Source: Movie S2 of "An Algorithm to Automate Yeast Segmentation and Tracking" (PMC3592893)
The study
The authors present a computer method that outlines (segments) individual budding yeast cells (Saccharomyces cerevisiae, W303 background) in phase-contrast time-lapse images and follows each one over time. Cells are selected semi-manually in the last image, then outlined and tracked backwards in time; the movie's printed clock runs forwards.

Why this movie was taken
It is part of the performance test on cycling cells, without mating pheromone, apparently one of three fields of view (inferred; the caption gives no details). Cells grew in a microfluidic flow cell at 30°C in synthetic complete medium with 2% glucose. The exact strain is not stated for this movie. Both panels show the same field in false colour: left, phase image plus segmentation outlines ("segm. + phase"); right, phase image only. No fluorescent marker is labelled. The meaning of the different outline colours is not stated. 63x objective; one image every 3 min, 0 to 300 min; no scale bar.

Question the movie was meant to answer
How do the computed outlines compare with the cells visible in the phase image, and does each outline stay with the same cell over time?

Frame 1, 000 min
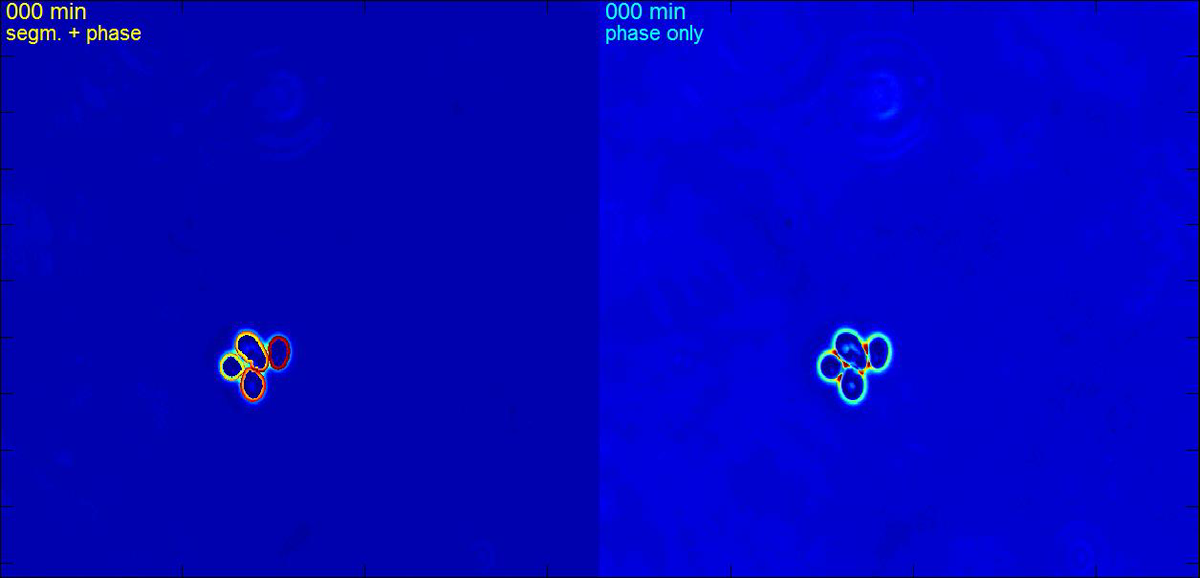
Budding yeast divide asymmetrically: each cell grows through G1 until Cdk1, activated by G1 cyclins, commits it to a new cycle at Start. Cdc42 then polarises actin and secretion to one cortical site, where new wall and membrane build a bud. The nucleus divides through the bud neck, and the septum is laid down and then digested, freeing a daughter usually smaller than its mother and so needing a longer G1. In rich glucose at 30°C, a cycle typically takes about 90 minutes, so 300 minutes should allow roughly three doublings. With no pheromone, nothing holds these cells in G1. The experiment asks whether each outline can stay with one cell as buds appear and neighbours crowd it.

The colony now is a founding cluster of four outlined, smooth ovoid cells touching one another, probably recent relatives that have stayed together after division. The longest cell lies between the others, and the small, rounder one beside it may be a younger daughter or a still-attached bud; phase contrast cannot show whether cytokinesis is complete. The longest cell's outline kinks where the cells meet, which could mark a tiny emerging bud or merely the bright phase halo between tightly apposed walls. The surrounding medium is empty, leaving room to expand.

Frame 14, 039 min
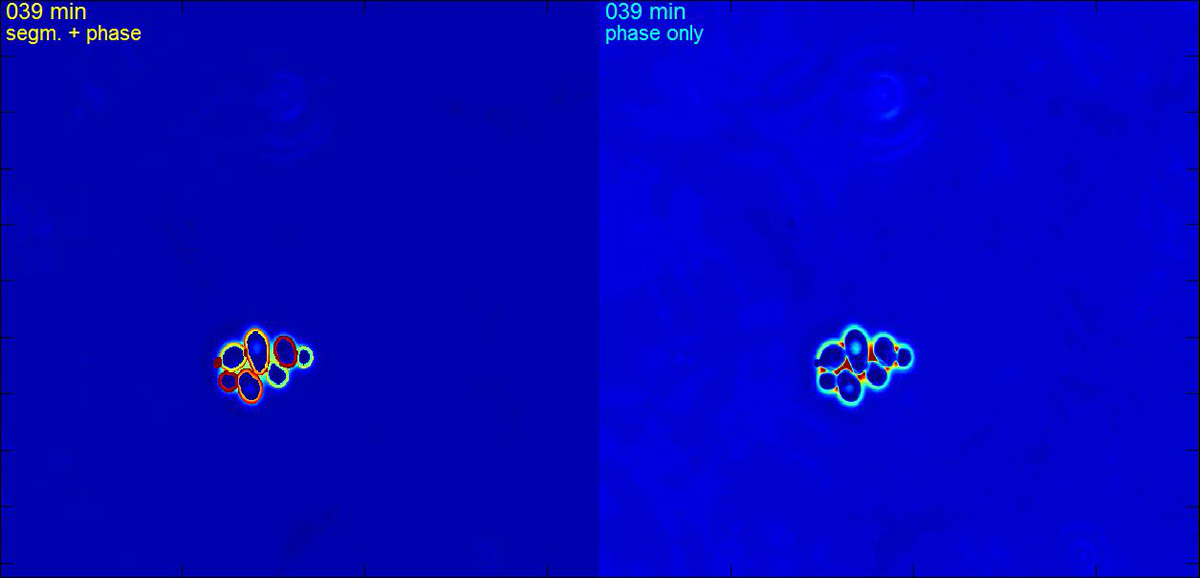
The founding cells have passed Start, polarised and begun to bud, taking the cluster from four outlined bodies to eight. A small bud shows by 12 minutes at the lower end of the long central cell. By 18 minutes a second sits on the free side of the right-hand founder and a third lies between the lowest cell and the small round cell. The small cell's outer edge draws out into a point by 30 to 33 minutes and becomes a tiny bud. The older buds enlarge steadily into round bodies, as expected when actin cables send secretory vesicles to the bud.

The small cell itself grows by about a third in visible area during the first 30 minutes, while the right-hand founder, already budding, does not. The small cell was therefore an independent cell in G1, and growing before a late bud fits a small daughter's longer wait for size. The outer two buds each touch only one founder, so their mothers are clear; by elimination the lowest cell probably made the lower-left bud and the central cell the first. The central cell has also turned more upright, probably pushed by growing neighbours. The new outlines mark bud emergence; no division is shown yet.

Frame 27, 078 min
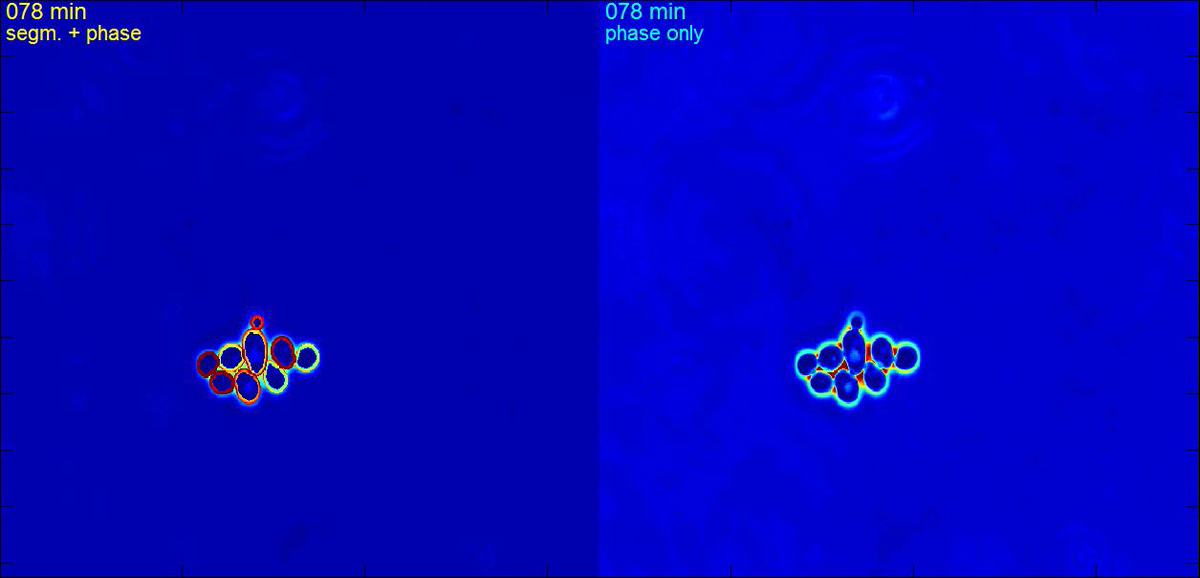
The colony is putting most of its growth into the existing buds, and the long central cell has started a bud at its free end. The left-most bud, tiny at 39 minutes, approaches its neighbours' size by 78; the far right one doubles in visible area, and both widen the cluster. The central cell's free end sharpens from about 54 minutes, carries a point by 57 to 60 and a small round body by 78, with its own outline and an obvious stalk-like neck, making nine bodies.

If the central cell made the bud seen by 12 minutes, it must have left mitosis and passed Start again, so that first nuclear cycle is probably complete although cytokinesis is not resolved. The gap of about 45 to 50 minutes is short. The other three founders each have a bud of their own from the same period, so another mother is less likely than a first bud that began earlier, hidden against the cell. Budding at the opposite end would fit a bipolar pattern, known in diploids and also expected where the axial landmark protein Bud4 is defective, as reported for W303. The pale body inside this cell, probably its vacuole, stretches lengthwise around 60 to 66 minutes and then breaks up, possibly as it prepares to enter the bud.

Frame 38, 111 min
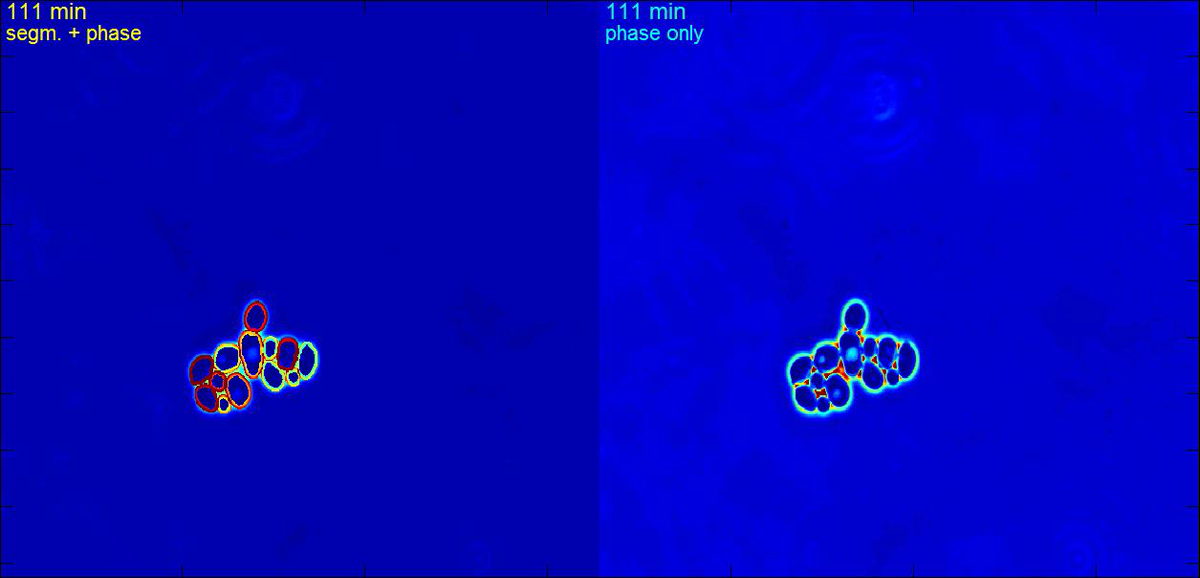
The colony separates its first mother–daughter pairs and enters a second wave of Start and budding, going from nine outlined bodies to thirteen. Between 84 and 90 minutes the narrow joint between the right-hand founder and its far right bud disappears and that bud swings upright. The lowest cell's bud turns its long axis by about 60 degrees between 87 and 90 minutes, which implies its neck has given way. Both buds were then about 70 minutes old, so mitosis, cytokinesis and septum cutting are probably complete, though nuclei and septa are not seen.

Polarised secretion now feeds four new buds. One is visible between the central cell and its right-hand neighbours by about 87 to 90 minutes, two follow at opposite ends of the gap inside the separated lower-left pair by about 96, and another lies between the right-hand founder and the far right cell by 99. They come roughly 70 to 80 minutes after the first wave, close to a full cycle in glucose. The gap between the lower-left pair opens before these buds are large enough to push, then widens as they grow, so wedging probably adds to a separation already made. The central cell's bud grows fastest; since that cell is probably still in the same cycle, the bud beside it likely belongs to a neighbour.

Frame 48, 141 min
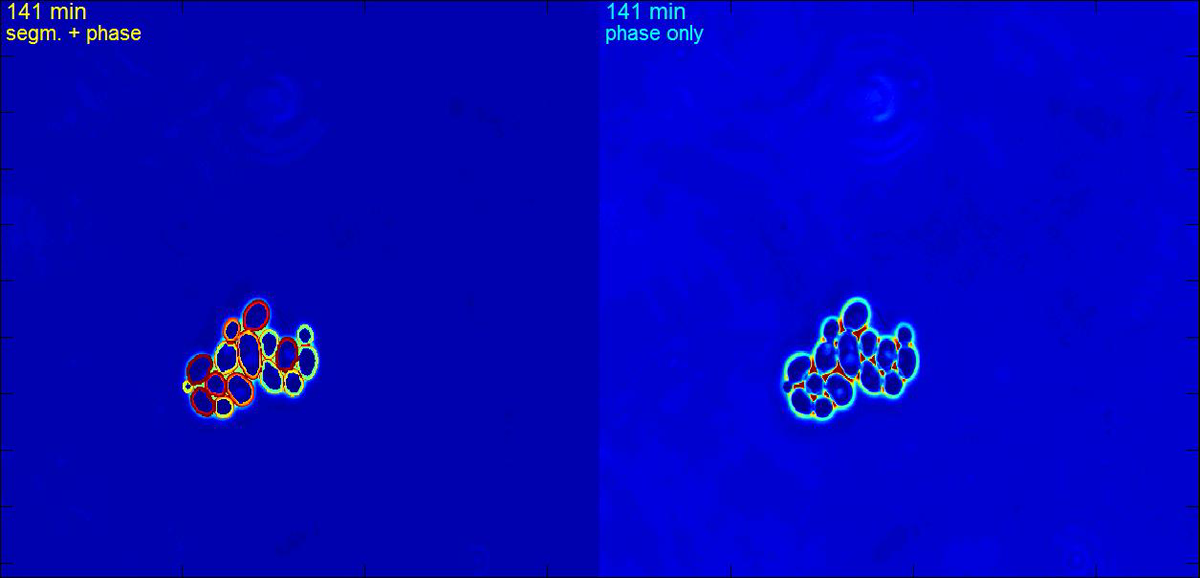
The colony is extending its second wave of budding, and three more cells have probably passed Start, taking the outlined bodies from thirteen to sixteen. A bud rises from the far right cell by about 117 minutes on a clear neck, so its mother is certain. That cell was itself a bud about 100 minutes earlier and came free of its mother near 87, leaving roughly half an hour of independent growth before Start, as expected of a daughter. Another bud appears between the central cell and its left neighbour by about 120, joined to the left neighbour, and a tiny one lies in the outer cleft of the left-hand pair by about 120 to 126, its mother unresolved.

The left neighbour's pale body, probably its vacuole, stretches up to the new bud's neck from about 126 minutes. Vacuoles are known to enter small buds 10 to 20 minutes after emergence (PMC8627559), so this is probably inheritance under way, though entry is not resolved. The central cell's pale body breaks into smaller patches after about 126 while the lowest cell's stays compact and cell edges stay equally sharp, which favours vacuole fragmentation over a focus shift. The 90–105 minute buds keep filling out, while the central cell's large bud grows more slowly and tilts slightly. That pair may be near or past cytokinesis, or simply pushed by the new bud.

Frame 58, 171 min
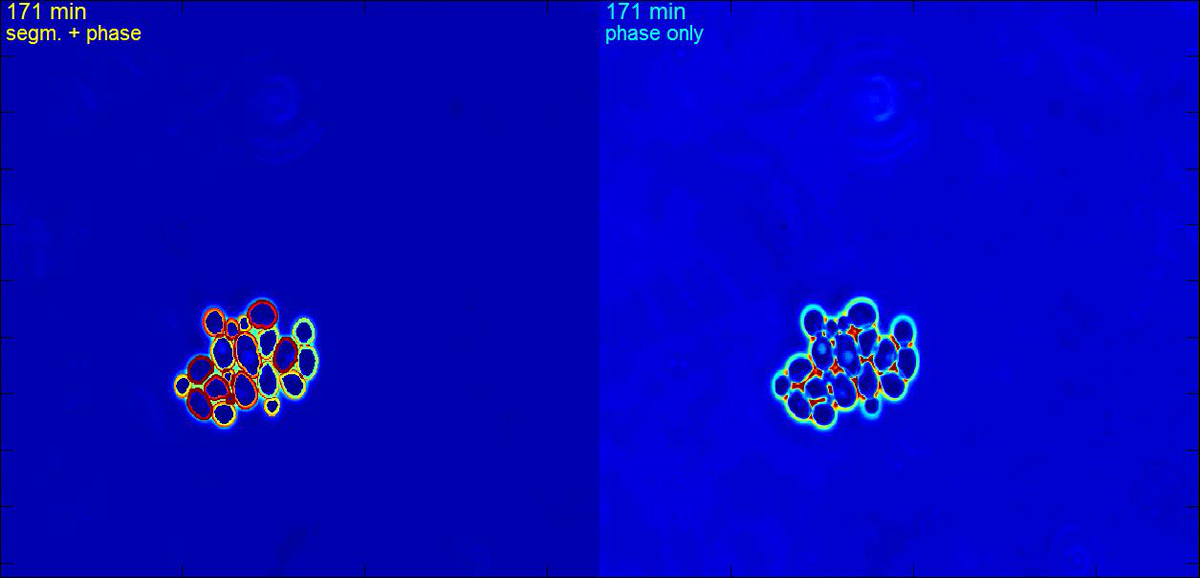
The colony is moving into a further round of Start and budding while its second-wave buds mature, taking it from sixteen outlined bodies to about twenty. A bud grows out of the lower tip of the more central right-hand cell by about 150 minutes and projects as a small sphere by 171. Two tiny buds arise between the top cell and the upper-left bud by about 159 to 162. Another small body lies deep among the lower-left cells at 171.

If the central cell made one of the upper pair, it has started a new cycle roughly 100 minutes after its 57–60 minute bud, so that bud, now the top cell, would be an independent daughter; the top cell itself, touching the second of the pair, could be that one's mother. The upper-left bud has enlarged quickly and swung outward, probably pushed by the new buds. The central cell's pale body is compact again by 171. Since the lowest cell's stayed compact while the central one was patchy, the change was probably a passing fragmentation and re-fusion of the vacuole rather than focus.

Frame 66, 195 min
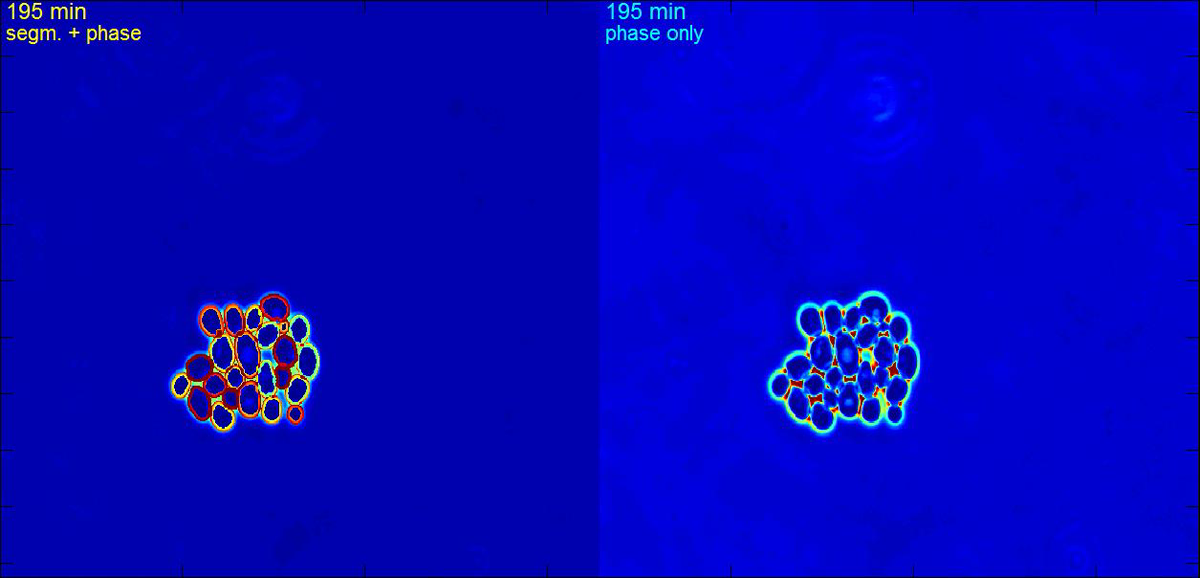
The colony is extending its third wave of budding, with about four new buds taking it from roughly twenty outlined bodies to twenty-four. A second body deep among the lower-left cells is clear by about 177 minutes. One bud emerges by about 180 minutes at the lower right and swells outward. It stays against the tip of the lower-right cell, its likely mother. Another appears beneath the top cell by about 186, and one inside the right-hand group by about 189. If the top cell made the bud beneath it, it has passed Start as an independent daughter about two hours after first appearing as a bud, though the neighbour below could be the mother.

The two upper buds grow fastest, from specks to nearly the size of the upper-left bud. They probably push the top cell aside as they fill the space. The possible deep lower-left bud at 171 has enlarged, confirming it was real. Gaps widen in the right-hand group as cells shift and tilt, probably because growing buds wedge them apart; this alone does not show that septa have been cut.

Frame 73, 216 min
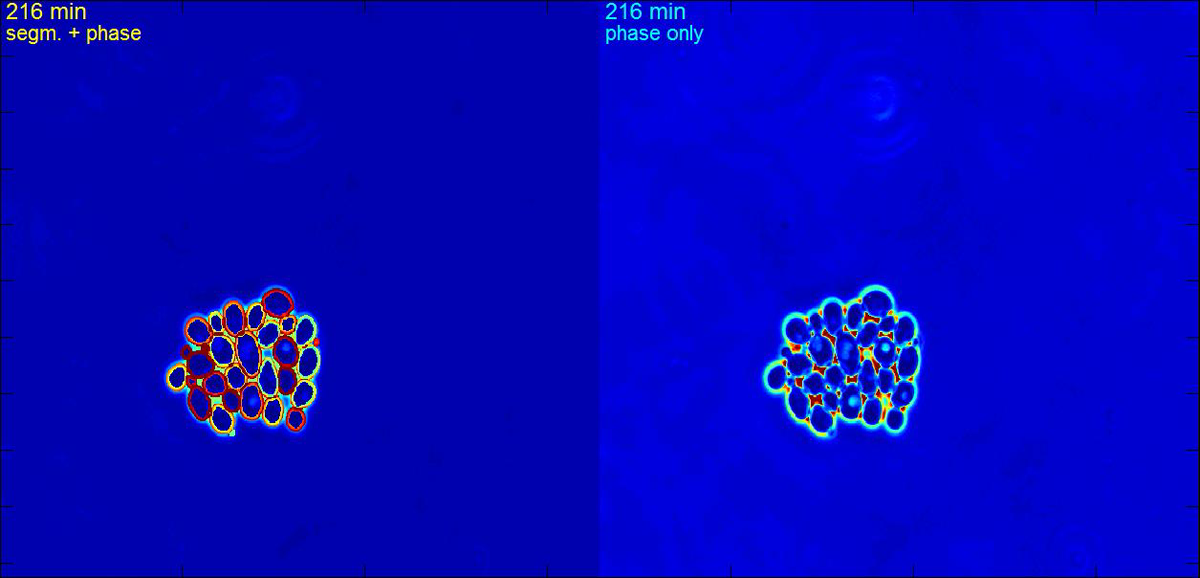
The colony is adding another group of buds, about six, which raises the total from twenty-four outlined bodies to about thirty. The first appears between the upper-left bud and its neighbour by about 201 to 204 minutes, and the upper-left bud swings outward and down as it grows, probably pushed aside. If the cell left of the central cell made both, it has budded again about 80 minutes after its 120-minute bud, close to a full cycle. By 213 to 216 minutes, a small bud sits on the left flank's outer cleft, a second is outlined on its inner side, and a third appears just below the left-most cell; specks emerge on the far right cell's free edge and beneath the lowest left-hand cell. Start is now happening at scattered times, as expected when mothers and daughters spend different times in G1.

The bud beneath the top cell and the lower-right bud keep enlarging. A pale body, probably the vacuole, becomes conspicuous in a right-hand cell and stays compact there and in the lower-central cell, while the central cell's turns two-lobed by 216. Neighbours that differ at the same moment point to remodelling within individual cells rather than a focus change.

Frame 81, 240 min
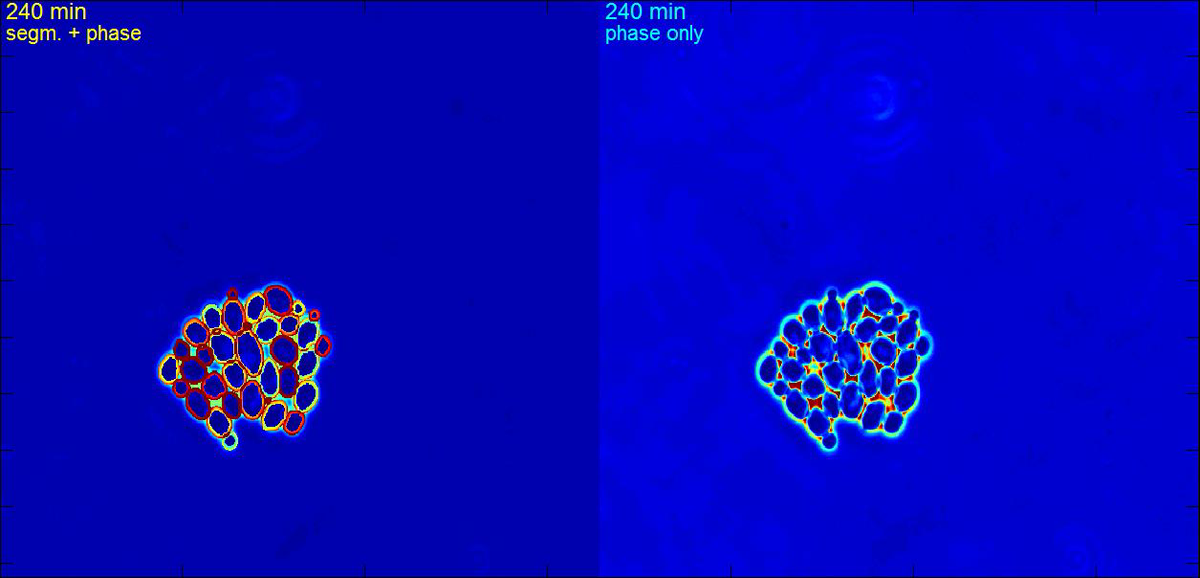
The colony is sending further cells through Start, and three new buds raise it from about thirty outlined bodies to thirty-three. By about 225 minutes, buds show at the top cell's right shoulder and at the free pole of an upper cell; by 237, another emerges at the upper tip of a right-flank cell. The upper cell's outer pole sharpens, then swells into a small sphere joined by a visible constriction, making parentage clear here. Polarised secretion also enlarges the bud below the left-most cell, the far-right bud and the lowest left-hand bud, whose narrow attachment is visible.

If the top cell made its shoulder bud, the bud beneath it at 186 minutes probably had another mother, since 40 minutes is too short for a cycle. The upper cell may be one of the buds of about 160 minutes, but budding itself only about an hour later would be fast for a daughter.

The right-hand cell's pale body fades and the lower-central cell's becomes patchy, through vacuole remodelling or focus.

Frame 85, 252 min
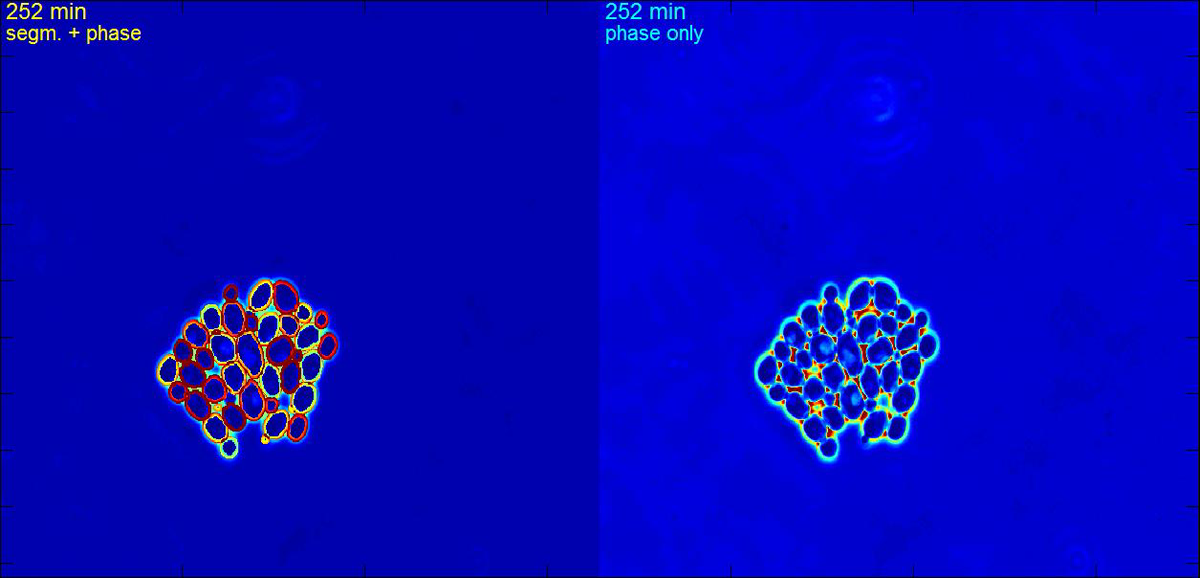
The colony keeps sending cells through Start at scattered times, and about four new buds bring it from thirty-three outlined bodies to roughly thirty-seven. By 249 minutes, a speck emerges on the free lower edge of the bottom right-hand cell, its clear mother since nothing else touches it there. Another is outlined below the top pair. By 252, small bodies also occupy the cleft beside the lower-central cell and the right side of the large right-hand cell, where crowding hides parentage. Secretion is still filling the older buds, including the upper cell's, now a rounder sphere beyond its constriction.

The top cell's left neighbour swings outward between 249 and 252 minutes, leaving the two side by side above a wider gap. So sudden a shift suggests stored crowding pressure was released, perhaps helped by the new bud below or by a cut septum, though neither is shown to be the cause.

Pale bodies, probably vacuoles, sharpen in several cells together, so focus probably contributes more than coordinated remodelling.

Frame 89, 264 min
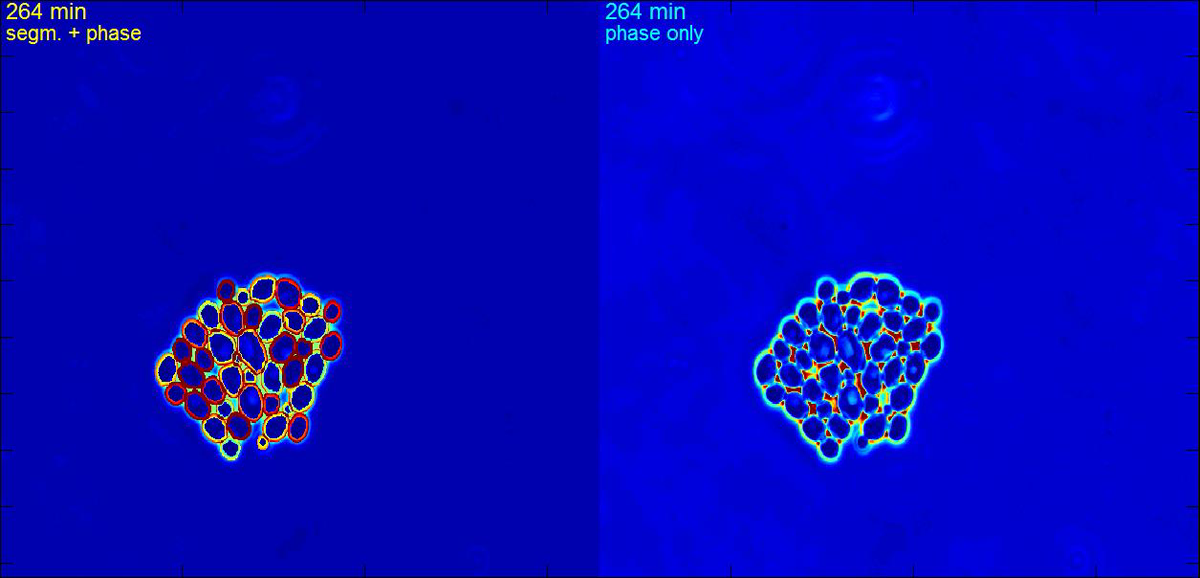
The colony is sending more cells through Start, and about five new bodies bring it from about thirty-seven outlined bodies to roughly forty-two. By 255 minutes, one bud shows in the notch between the upper cell and the top-left cell, and another, deep among the lower-left cells, is distinct by 255 to 258. By 264, small bodies are also outlined at the lower tip of the long central cell, along its lower flank, and in the lower-right crowd. The top-left cell is the likelier mother in the notch, since the upper cell began its visible bud only about 40 minutes ago. If the central cell made the lowest new bud, its interval from the pair of about 160 minutes is again about 100 minutes, matching the earlier gap, but the bud also bridges to the lower-central cell's upper pole, so that cell is at least as likely.

Polarised secretion keeps filling older buds: the bottom right-hand cell's speck becomes a small sphere still against its mother, and the bud on the upper right flank enlarges and pushes outward. Growth inside the packed colony probably drives its edge outward as neighbours shift, with clefts opening between them.

